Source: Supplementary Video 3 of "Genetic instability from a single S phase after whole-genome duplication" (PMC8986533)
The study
The authors make tetraploid cells from diploid human RPE-1 cells (by mitotic slippage, cytokinesis failure or endoreplication) and study the first interphase that follows, including DNA replication, using diploid cells as the comparison.

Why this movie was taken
It is the diploid, untreated example in a set of four live recordings of replication (diploid or tetraploid, with or without low-dose palbociclib before S phase). A living RPE-1 cell in S phase stably expresses a fluorescent PCNA chromobody (cyan), which marks PCNA in the nucleus; PCNA foci are used as active replication sites. Red is not explained for the movie itself; in the matching figure it marks sites reconstructed in 3D with Imaris software. Spinning-disc z-stacks (0.5 µm steps) were taken every 15 min. Scale bar 5 µm. No clock is printed, and many file frames are repeats. The small box at upper right is not explained; it appears to be an overview of the imaged volume.

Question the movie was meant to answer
How do the number, size and distribution of PCNA foci, and the nuclear PCNA signal, behave over time in a diploid cell?

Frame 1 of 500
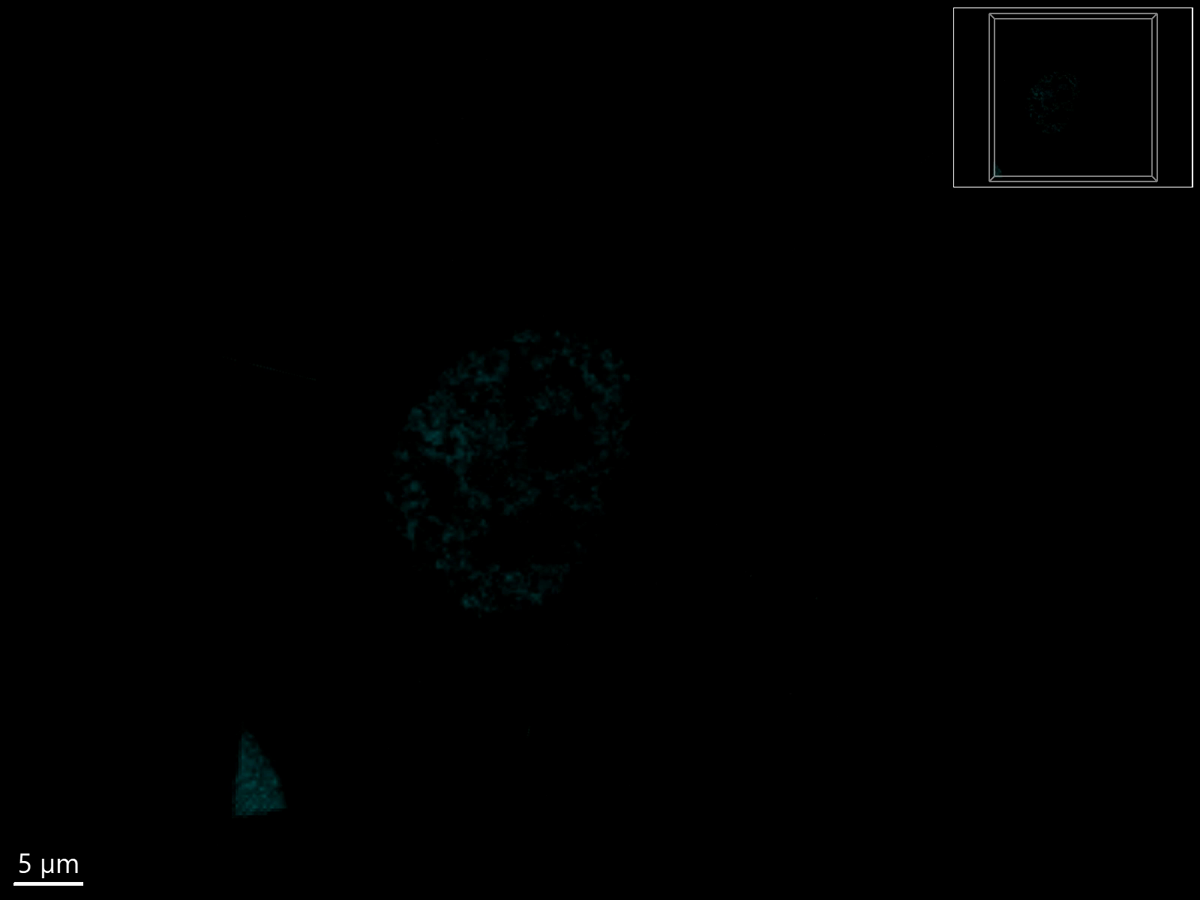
This is the nucleus of a diploid RPE-1 cell around the time it copies its DNA. PCNA is a ring-shaped clamp that is loaded onto DNA at replication forks, where it tethers polymerases and recruits factors for Okazaki-fragment maturation. The chromobody binds endogenous PCNA, so it shows both the free nucleoplasmic pool and the clamps concentrated at forks. In HeLa cells carrying a PCNA chromobody, small scattered foci mark early S, larger foci around the nucleoli mark mid S, and foci at the nuclear edge mark late S (PMC3447815). The movie asks how this programme runs when a normal genome is matched by a normal supply of replication factors, the baseline for judging tetraploid cells.

At the start, the nucleus, roughly 17 by 20 µm, holds weak, mottled PCNA signal without discrete bright foci, and no reconstructed sites are marked. PCNA is therefore scarce and not visibly concentrated at replication sites, which fits a cell in late G1 or at the G1/S boundary; very early S with foci below the display threshold would look similar. The rounded PCNA-poor regions inside are probably nucleoli. The wedge of smoother signal away from this nucleus is probably a neighbouring nucleus cut off by the edge of the imaged volume. It is several times brighter, so the weak signal here probably reflects this cell's own stage rather than a generally dim recording.

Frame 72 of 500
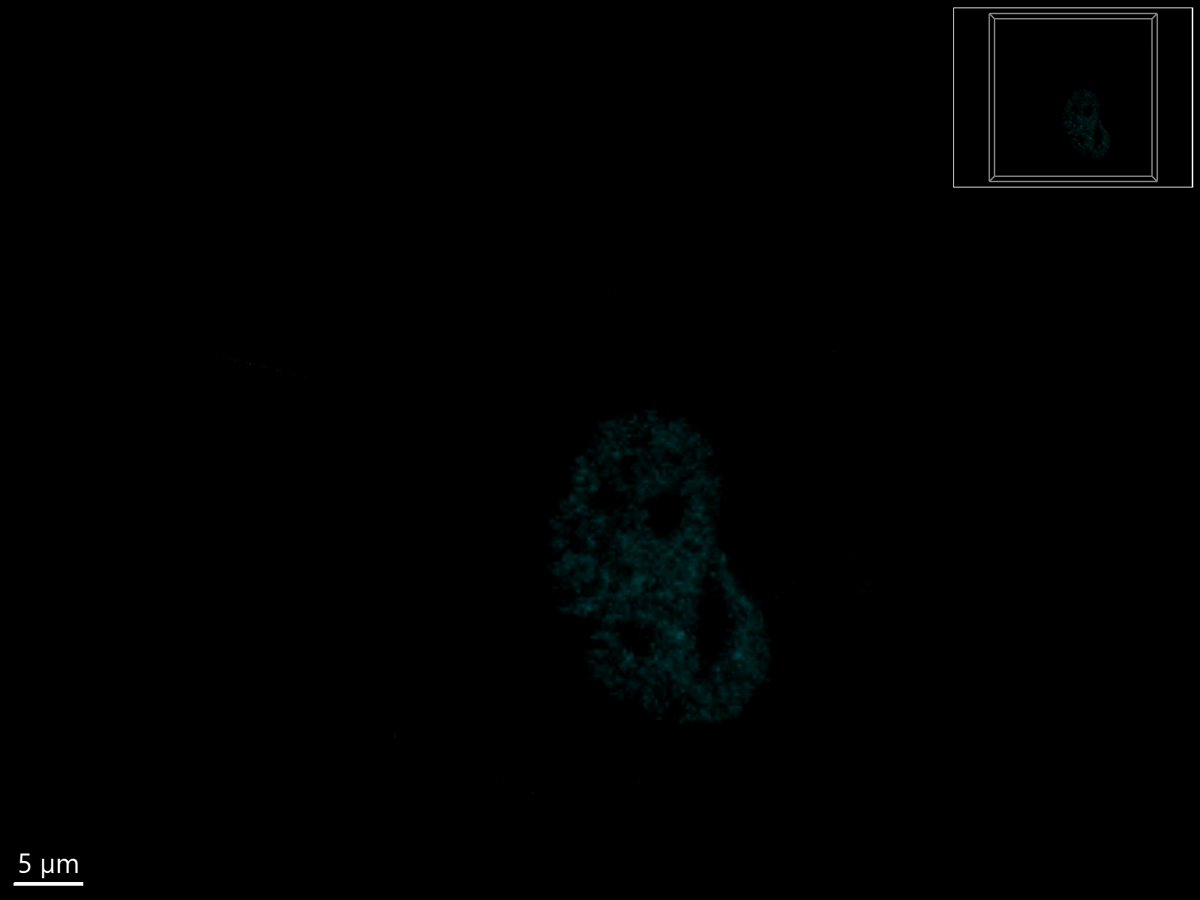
The nucleus is building up its PCNA pool but has not yet assembled a lasting set of detectable replication foci. Its PCNA signal gradually becomes fuller and more even, so the PCNA-poor compartments, probably nucleoli, stand out more sharply. Rising PCNA would fit approach to or entry into S phase, because in other cells E2F drives PCNA expression around G1/S. The chromobody cannot separate new protein from redistribution here, and the flatter, reshaped nucleus could also change the apparent brightness.

Isolated reconstructed sites appear along the way, about one at a time and in different parts of the nucleus, without persisting. They may be the first clusters of forks, or merely fluctuations crossing the detection threshold, so they do not yet establish an S-phase pattern.

Meanwhile the nucleus shifts by roughly 13 µm, elongates and becomes indented, probably as the cell migrates and its cytoskeleton deforms it. The neighbouring nucleus leaves the imaged volume.

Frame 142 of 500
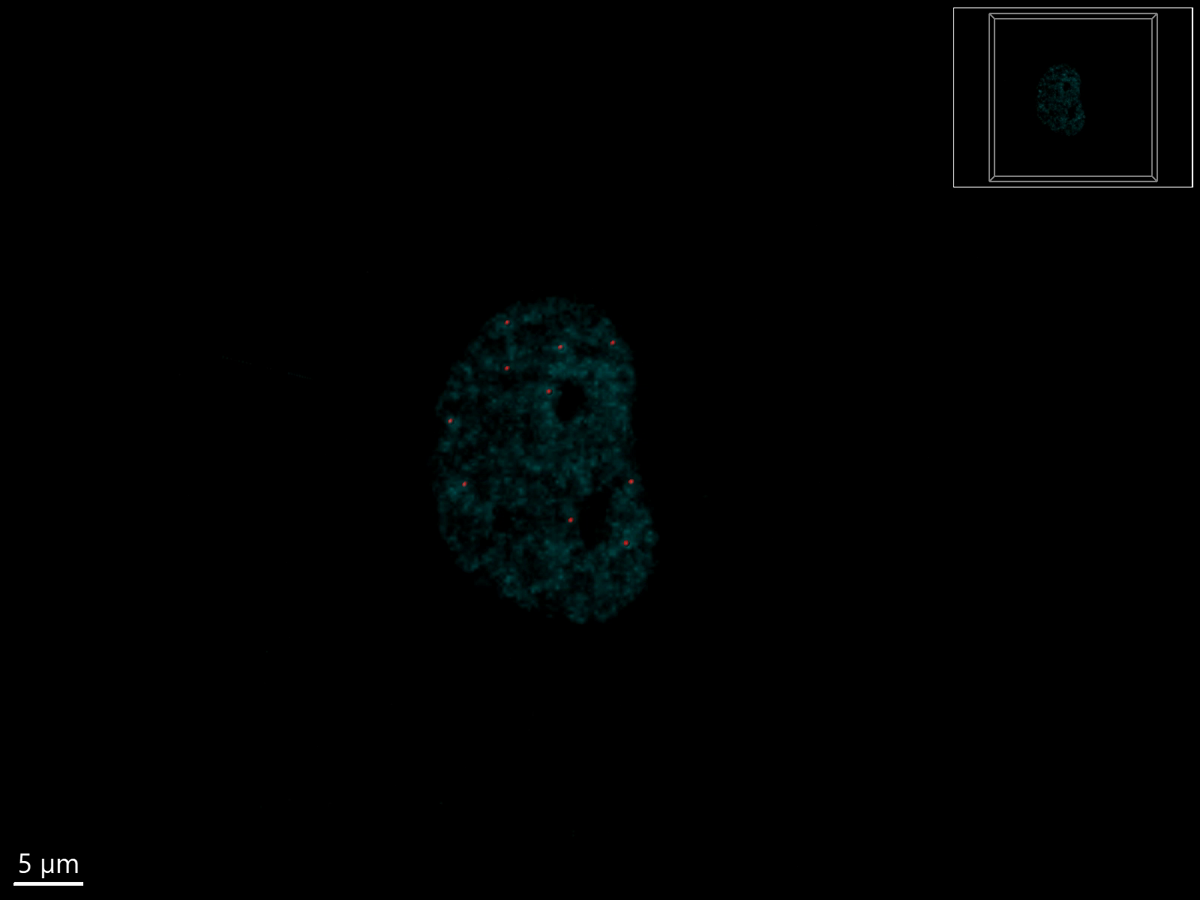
The nucleus now appears to be entering S phase, with PCNA concentrating at enough places to cross the detection threshold repeatedly. Reconstructed sites rise from none to one or two, then four, six and about a dozen, with ten at the end. This sustained increase makes random fluctuation a weaker explanation than before, although individual sites cannot be followed reliably from one time point to the next. Forks within a cluster probably finish while others start elsewhere.

The sites are small and scattered through the interior, near the nuclear edge and beside the probable nucleoli, without the large clusters of late replication. This fits early S phase. Ten marked sites surely undercount active forks, since the surrounding PCNA also becomes brighter and more granular, suggesting many foci too faint or crowded to be marked. The brightening fits a growing PCNA pool, more clamp loading, or both.

The nucleus moves another 11 µm or so and its indentation becomes shallower, suggesting that the deforming force has eased.

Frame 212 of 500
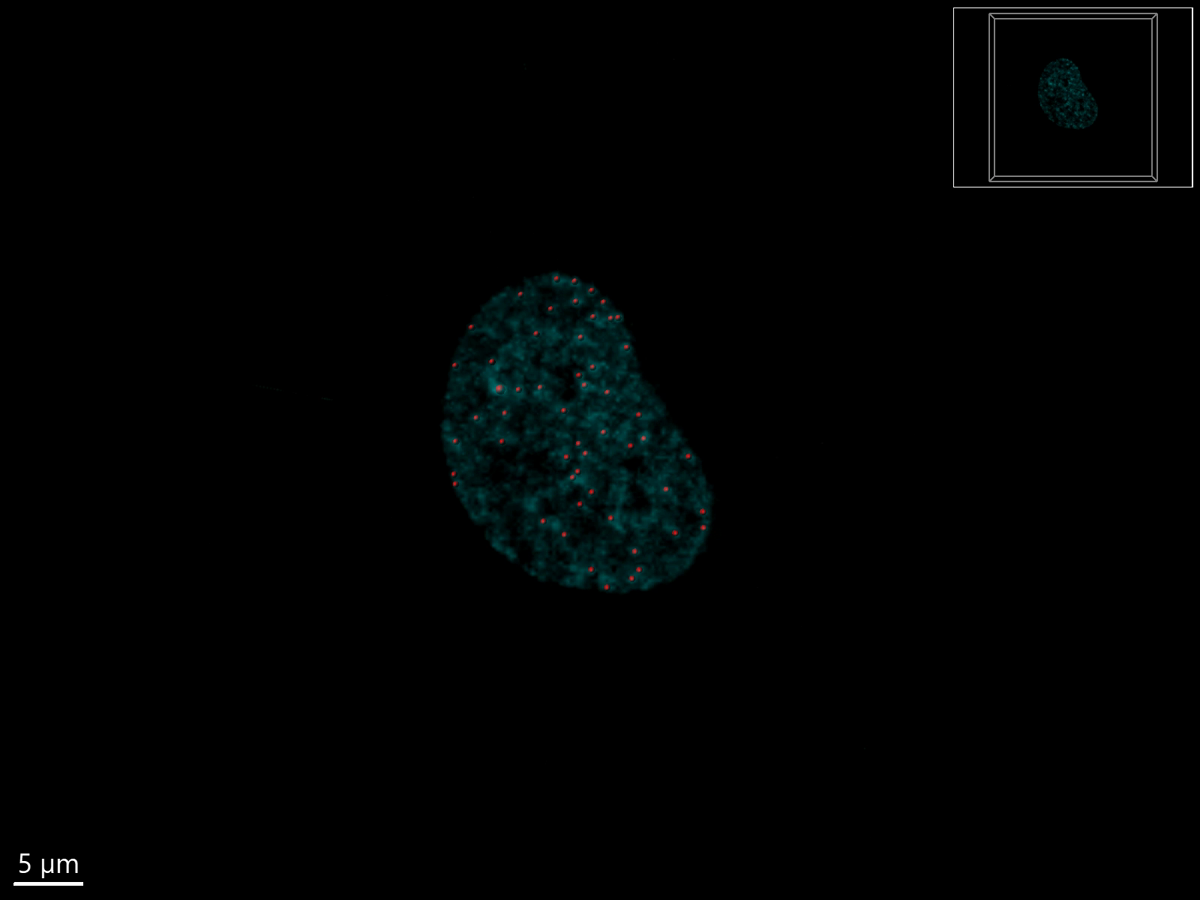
The nucleus is now clearly in S phase, recruiting PCNA to many more detectable replication sites. Marked sites rise from ten to about fifteen, then pass thirty and reach just over fifty, over about two hours. This progressive increase fits successive origin firing, probably as S-phase CDK and DDK activate licensed origins, with new clusters outpacing those that finish. Some of the rise may instead be existing clusters brightening past the detection threshold.

All marked sites stay small, about 0.4 µm or less. They first become dense between the probable nucleoli and near the indentation, then spread through the nucleus. By the end slightly more than a quarter lie in the outermost micron, which covers about a fifth of the projected nucleus, so any edge enrichment is slight and too weak to call mid S.

PCNA signal summed over the nucleus also rises by about half, and the haze between sites brightens rather than thins. The pool is therefore probably still growing while clamps are loaded, rather than only being redistributed, although part of the haze may be unresolved small foci. In other RPE-1 cells endogenous PCNA climbs gradually from around S-phase entry (PMC5464964). The nucleus also gains a little over a tenth in projected area, through growth, flattening or both.

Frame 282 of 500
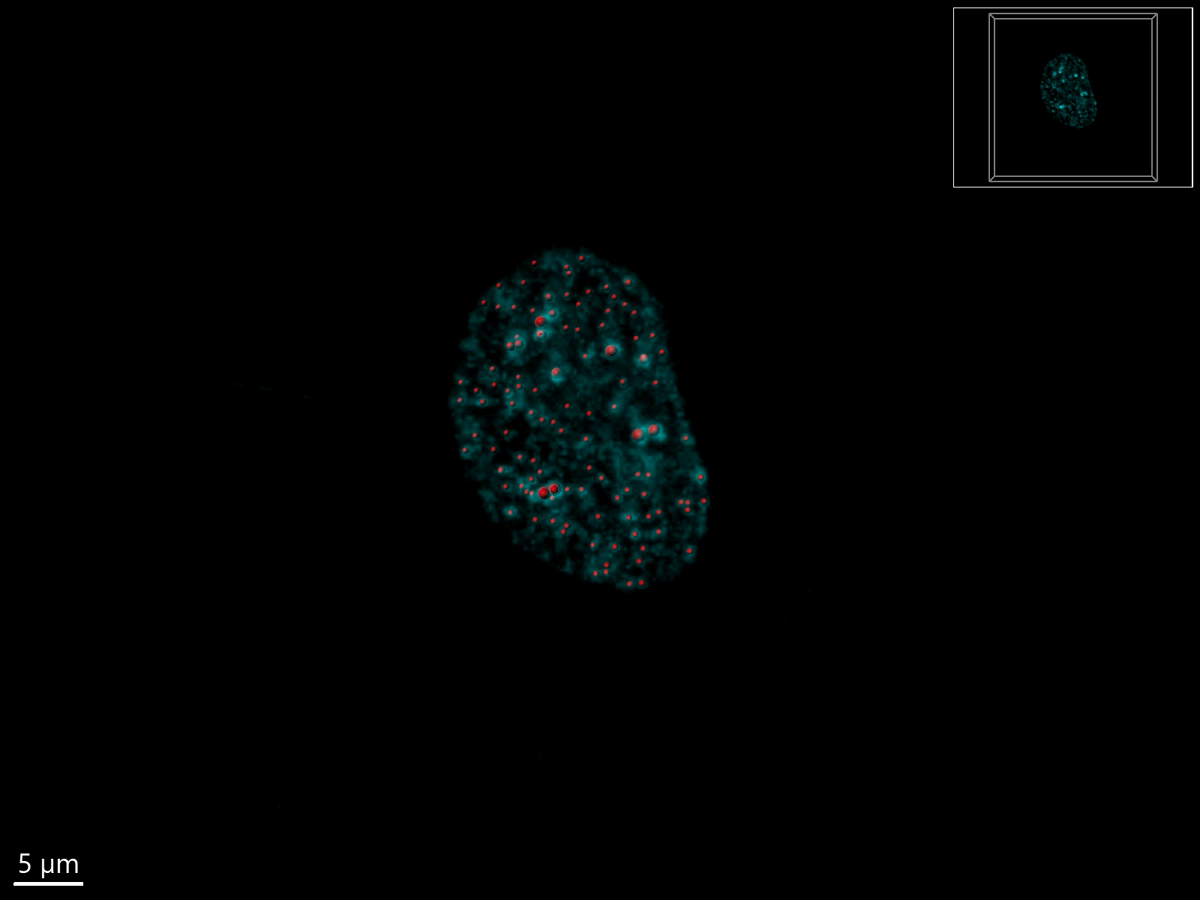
The nucleus is moving from early toward mid S phase, with forks still numerous but PCNA increasingly gathered into larger replication sites. Over about two hours marked sites rise from about fifty to around 130, then ease to about 110 as several sites enlarge, so site number and site size begin to part ways. The one early dip coincides with a brief dimming of the whole nucleus and reverses at the next time point, so it is probably lost detection rather than fewer forks.

The first clearly larger foci appear inside the nucleus, a few more follow, and by the end several reach about 0.7 µm, some paired. They are probably compact chromatin, such as perinucleolar or pericentromeric DNA, where many forks run close together; in HeLa chromobody cells rising number with marked enlargement is the sign of mid S (PMC3447815). Fusion of neighbouring foci below the resolution limit could look similar.

PCNA between foci becomes patchier and darker although the summed signal rises by about a fifth, which supports recruitment from the nucleoplasmic pool while that pool is still being supplied. The share of sites along the nuclear edge falls, to no more than its share of the area, so the added activity is mostly interior. Small scattered sites persist, so the stages overlap.

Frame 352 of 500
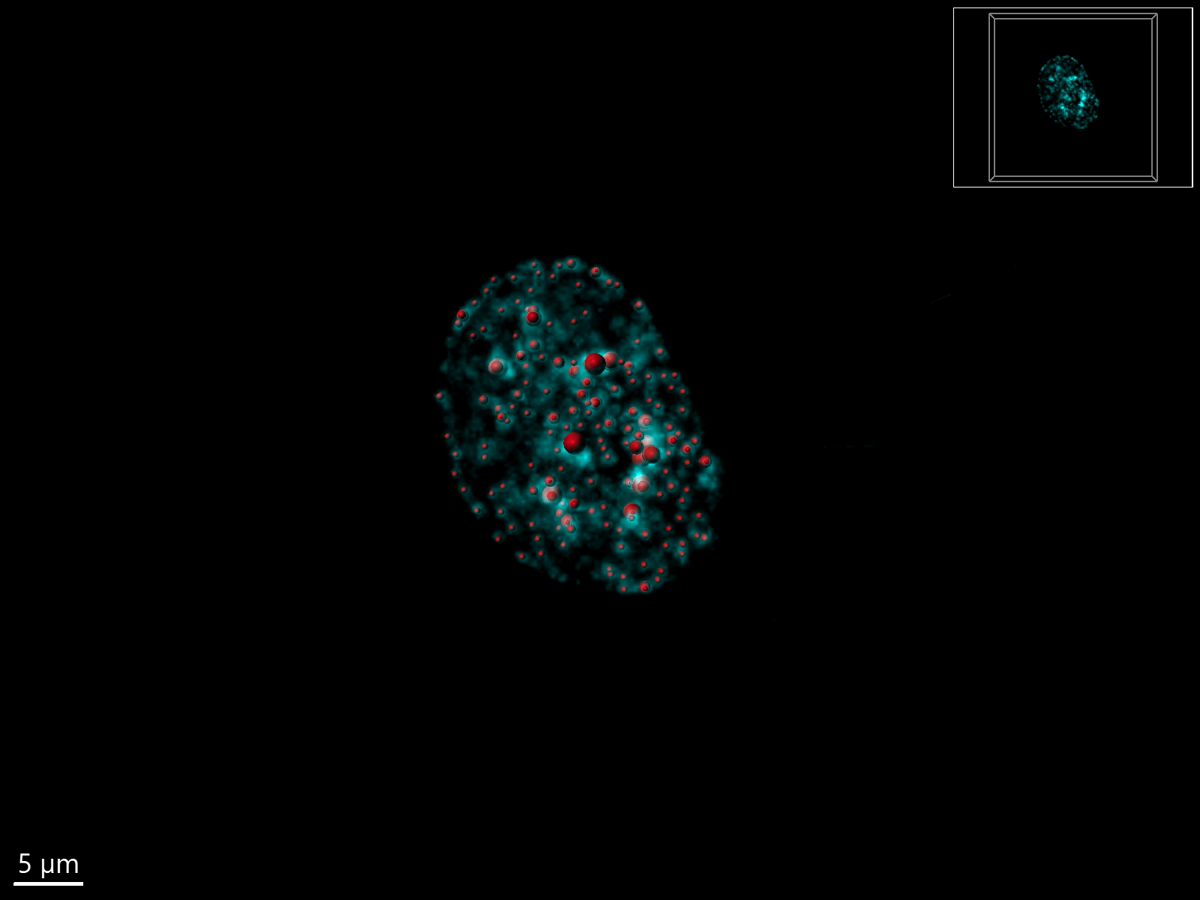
The nucleus is moving deeper into mid S phase, adding replication sites again while concentrating PCNA into larger ones. Marked sites hover around 90-110 for about the first hour, then climb to about 150. Growth in focus size outpaces this, as the largest roughly double in width, which is expected when forks work close together in compact chromatin.

Replication sites turn over at different rates. One pair of foci in the nuclear interior fades early, probably because its DNA is finished, whereas a cluster near one flank persists, gains members and brightens over about two hours. That cluster could be a heterochromatic domain replicating in succession. The inactive X is a speculative candidate in this female line, but in mouse cells it replicates near-synchronously within about 80 minutes (PMC11514477), so the long, stepwise build-up does not point to it. By the end, two foci reconstruct at about 1.5 µm, one beside a probable nucleolus.

Small foci bead the nuclear edge, most clearly midway, but the larger foci and the brightest PCNA stay in the interior. The summed PCNA signal rises by nearly half, mostly in the second half of the interval, while the gaps between foci darken. The nucleus is therefore loading more clamps, probably from a larger PCNA pool.

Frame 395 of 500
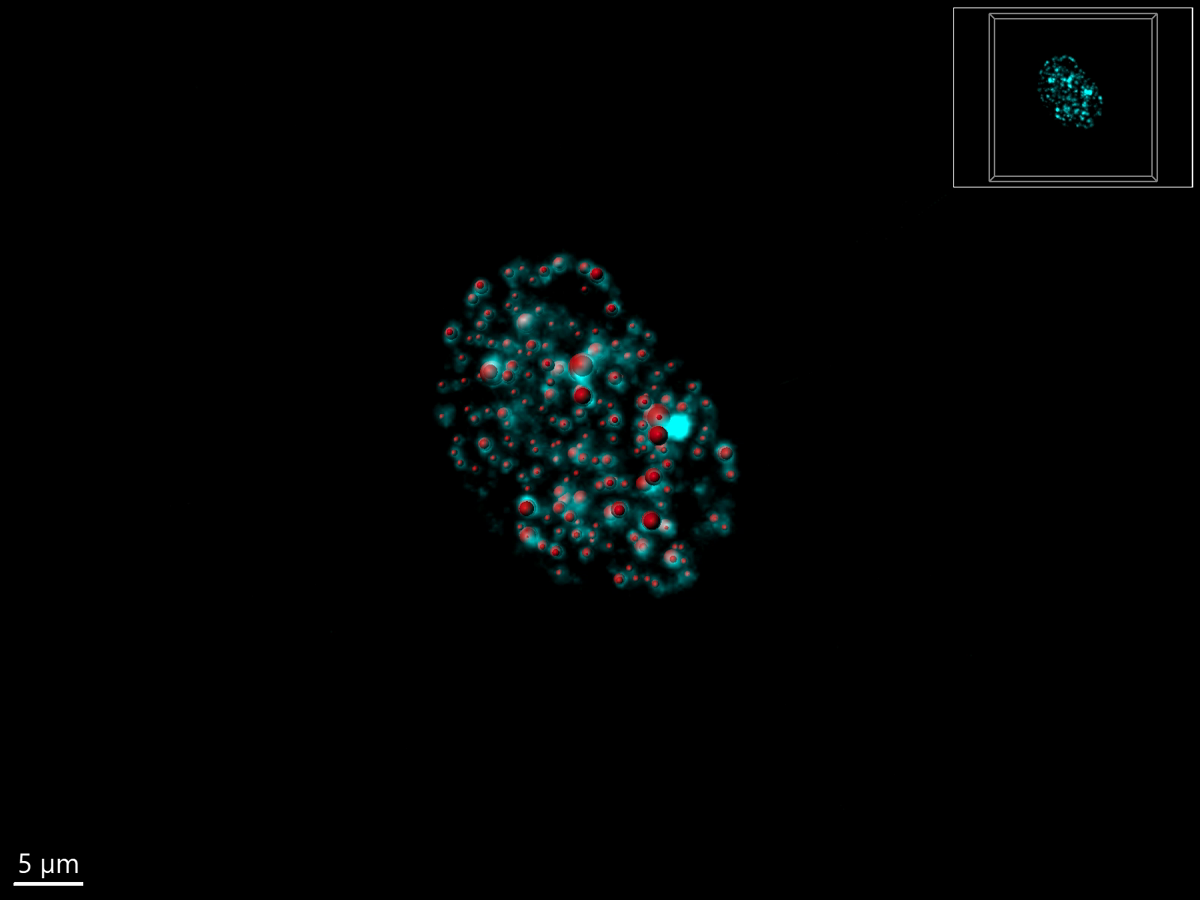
The nucleus is progressing toward late S phase, with PCNA leaving diffuse and finely granular regions and gathering into discrete, brighter replication sites. Marked sites level off at about 150-160, the most so far, so origin firing and termination are now roughly balanced. The haze between them fades to almost nothing at 15-min steps while the summed PCNA signal stays nearly level, which fits the free pool being drawn onto chromatin. Many foci become rounder and larger. The edge beading also breaks into separated foci, probably as some peripheral domains finish while others continue.

Large interior domains behave differently. One of the two 1.5 µm foci resolves into two or three smaller ones within a time point and is gone by the end. The other repeatedly splits into neighbouring foci and brightens again, and is still strong at the end, so DNA within one territory is probably replicating in turn.

The flank cluster persists throughout these 75 minutes, extends into a chain, and ends beside an intensely bright, roughly 2 µm PCNA body. Its build-up nearby over the preceding time points favours a heterochromatic domain with many forks firing together, though its sharp final brightening could include fusion of neighbouring foci. The reconstruction leaves this body unmarked, so marked sites understate the largest PCNA accumulation.

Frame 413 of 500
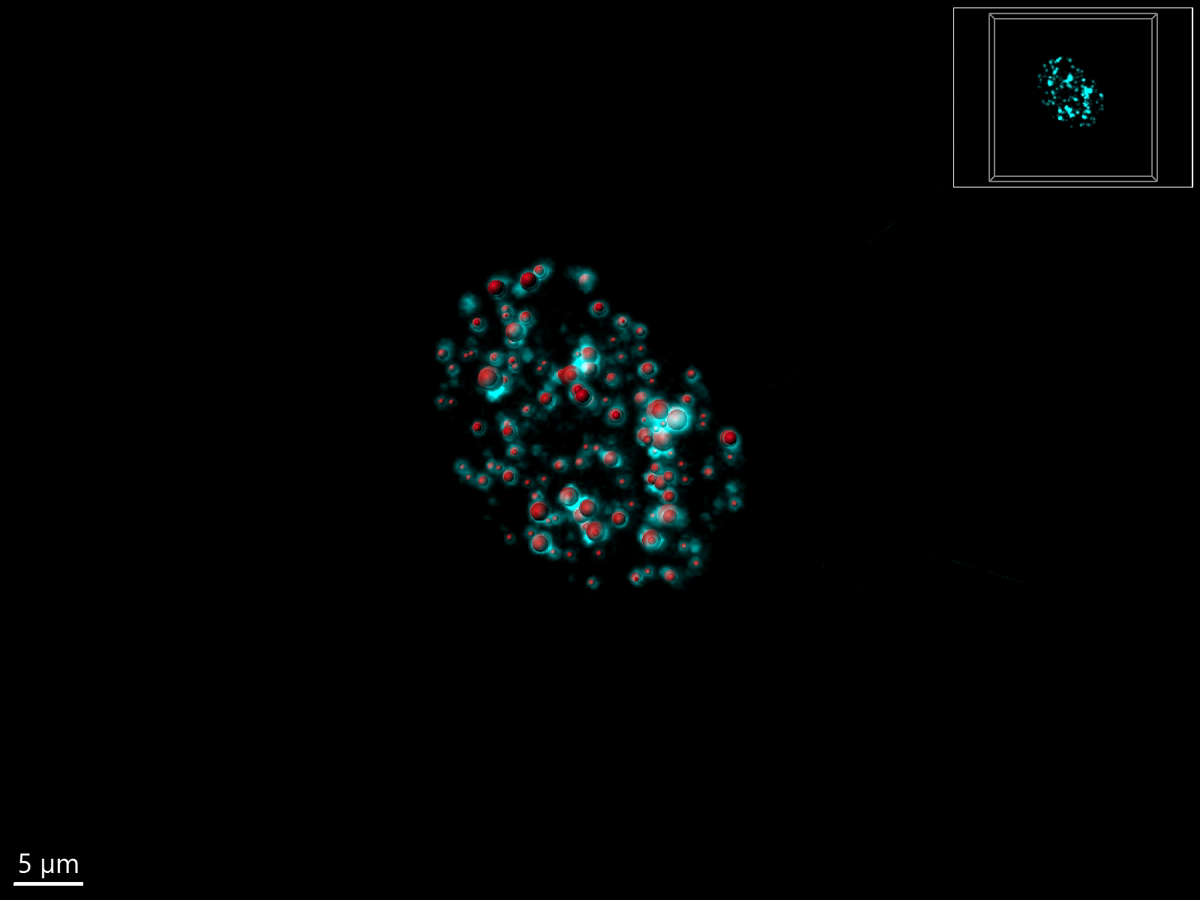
The nucleus has moved into late S phase: forks in the finer, dispersed domains are finishing, while PCNA remains loaded in fewer, larger clusters. Over about two time points, marked sites fall by more than a third, to just under a hundred, mostly through loss of small interior ones, while those wider than about 0.8 µm become more numerous. The nucleus keeps its size and shape. The space between sites stays almost empty of visible PCNA, so the clamps given up by finished domains are not yet seen as haze. They have probably been reloaded at the remaining clusters or spread too thinly to clear the display threshold; the summed signal drops only by about a tenth.

New late domains meanwhile switch on together. A loose group of small foci between probable nucleoli becomes a tight cluster of bright foci about 1 µm across, and the flank chain persists, fitting heterochromatin replicating in succession.

The intense unmarked body in the last note is now an ordinary marked focus. The same flat brightness briefly appeared at an edge focus, so its sharp brightening was probably partly a reconstruction effect rather than sudden loading or fusion.

